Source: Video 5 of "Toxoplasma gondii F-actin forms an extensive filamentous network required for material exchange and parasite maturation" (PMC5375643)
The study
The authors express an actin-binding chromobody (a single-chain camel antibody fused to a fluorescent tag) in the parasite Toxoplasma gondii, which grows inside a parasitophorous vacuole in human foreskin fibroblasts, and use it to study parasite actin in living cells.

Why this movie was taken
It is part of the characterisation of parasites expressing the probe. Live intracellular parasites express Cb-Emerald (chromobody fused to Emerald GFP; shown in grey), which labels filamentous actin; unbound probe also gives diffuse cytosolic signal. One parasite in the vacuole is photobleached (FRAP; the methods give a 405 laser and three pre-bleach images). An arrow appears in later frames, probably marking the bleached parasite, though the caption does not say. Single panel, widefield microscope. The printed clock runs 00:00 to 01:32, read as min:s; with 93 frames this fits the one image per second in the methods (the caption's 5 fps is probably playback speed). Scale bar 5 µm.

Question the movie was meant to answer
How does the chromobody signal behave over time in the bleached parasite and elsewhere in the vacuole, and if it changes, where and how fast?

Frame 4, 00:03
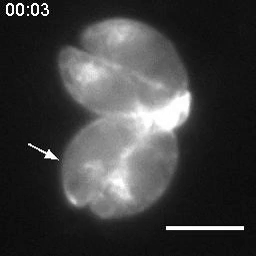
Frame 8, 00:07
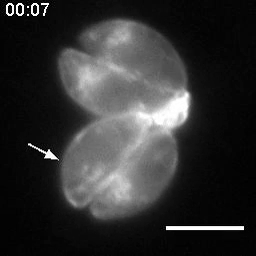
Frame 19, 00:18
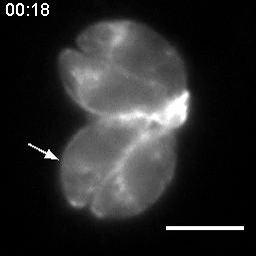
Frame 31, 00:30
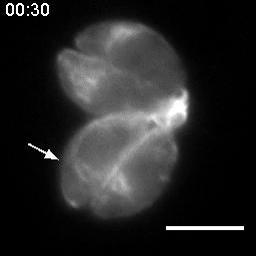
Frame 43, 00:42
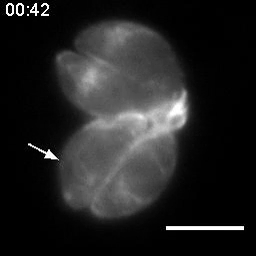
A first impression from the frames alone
The bleached parasite keeps its deficit although an F-actin hub visibly joins the group. Seen: the arrowed parasite starts as the brightest of the four, drops in one step at 00:03, and from then on only matches its siblings. Relative to them, the earlier notes estimate that its interior stays roughly a fifth to a quarter below its pre-bleach level until 01:32. Inference: a visible actin hub need not be an open route for this probe on this time scale. The connection may be narrow, gated or closed by the laser, or actin binding may slow the probe. Parasites in one vacuole can exchange soluble protein in other work, so the contrast deserves attention. The bleach is shallow, and siblings drift apart by a similar amount late on, so slow exchange may be hidden.

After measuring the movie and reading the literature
One bleached parasite is barely refilled by siblings
In the single vacuole filmed, one of four Toxoplasma parasites gathered at an actin-rich hub lost about a fifth of its actin-probe signal when bleached and showed little overall refilling in the first half minute, but the three siblings disagree with one another and nothing here tests whether the hub is open or closed.

The decisive tests are missing: no soluble marker shares the vacuole, no second Cb-Emerald parasite is bleached whole, and one sibling speaks against the claim. What follows concerns one bleached parasite in one vacuole.

Tachyzoites in a vacuole stay joined at the residual body, and free GFP usually passes between them within about a minute (PMC5477499; Figure 2A). Video 5 bleaches one of four parasites around a bright F-actin hub that carry an actin-binding probe.

The step is real. The arrowed parasite falls to 0.82 between frames 3 and 4, while its siblings read 1.04, 0.98 and 1.01. The vacuole moves and the hub changes shape at the same moment, but that would not single out one cell.

Afterwards, normalised to all three siblings, the parasite reads 0.80, then 0.81 at 30 s, 0.81 at 60 s and 0.84 at the end. With matched baselines it regains -5% of its deficit by 30 s, against 32% for GFP in Video 2. The difference shrinks to 11 against 35% at 60 s and has gone by 85 s, where ranges overlap. It also depends on the reference: two siblings give -10% at 30 s, the third +28%, and by the end only one of three shows no recovery. Siblings themselves diverge by 18-29%, and unbleached parasites in Video 6 wander similarly. My GFP trace recovers less than the published plot, and Video 1, published as flat, rises in my measure, so the method is imperfect in both directions.

The loss is uneven. The apical actin patch stays near 0.70, while the hub side and tip end at 0.94 and 0.97; the dimmest pixels stay about a fifth low for 80 s. Part of the deficit may be a structure not rebuilt rather than probe that failed to arrive.

The caption reports recovery through filaments growing from the periphery. No figure opened plots this movie, and the cell average does not show it; local filament growth is not excluded.

Whether the hub is closed to the probe cannot be told. Weak chromobody binding and fast filament recovery argue against a long-lived actin trap. Nor is the idea new: CAP mutants keep connections without rapid transfer, and nearly 30% of vacuoles fail to recover in another study (PMC6785269, PMC6147133). What remains is a modest, single-vacuole contrast with GFP that a two-colour FRAP could settle.

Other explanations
1. Sibling drift and lost apical structure make a partly recovering cell look flat (about 25%). For: D alone reads 28% at 30 s and 67% at 85 s; the deficit is deepest on the apical actin patch while tip and hub-side end at 0.97 and 0.94. Against: B gives no recovery at any time (-10, -13, -14%), and the dimmest pixels stay 18-23% low to 80 s.
2. This parasite is simply unconnected, or its route was closed by the laser (about 20%). For: nearly 30% of vacuoles show no recovery in PMC6147133. Against: nothing in the movie; it is untested without a soluble marker.
3. Focus or position change at the bleach alone (about 4%). For: shift of about 2.6 px and a changed hub at frame 4. Against: siblings stay within 5% while A drops 18%.
4. Fast equilibration within the bleach interval (about 1%). Siblings changed by +4, -2, +1%, not a loss.
The caption's recovery by new filaments from the periphery may be true locally; it is not seen in the cell average.

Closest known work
Nearest: PMC6785269 (opened). CAP mutants keep physical residual-body connections to all parasites, many carrying chromobody signal, yet lose rapid transfer; it states rapid transfer is not an indicator of connectivity. Same idea; there mCherry in a mutant, here Cb-Emerald in unmutated parasites.
- PMC6147133 (opened): nearly 30% of vacuoles do not recover regardless of strain. Makes one weak recovery ordinary.
- PMC5477499 (opened): GFP refills in about 1 min with sibling loss; nuclear GFP-SET8 takes 5-20 min, so slow exchange of a retained protein is known.
- PMC6372287 (opened): GFP plateaus at about 1 min and needs FRM3; no chromobody transfer test in the passages read.
- PMC5375643 (source, opened): GFP exchange, actin dependent.
Left as new: only that a sibling-normalised whole-cell trace of a chromobody FRAP, not plotted in the source, rises more slowly than GFP in one vacuole.

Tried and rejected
- Recovery curve fit: k = 0.004 per s against the sibling sum, zero against B, 0.007 against C and D; set by sibling drift, not used as a rate.
- First version of the GFP comparison used unequal baselines and gave 3% for Cb-Emerald at 30 s; replaced by the matched test.
- My GFP control recovers only about a third of its deficit and then plateaus, less than the paper's plot; so the method may under-read recovery, which weakens the contrast.
- Small cytosol discs: sibling ratios swing 10-15%.
- Movie 1 as no-exchange baseline: my ratio rises 0.48 to 0.61 although the paper plots it flat; background jumps 32 to 98 and focus changes. Small slow rises can therefore be artefact.
- Movie 6 as drift null: unbleached cells wander from 0.83 to 1.21 by 80-93 s, so late changes of 10-20% carry no weight.

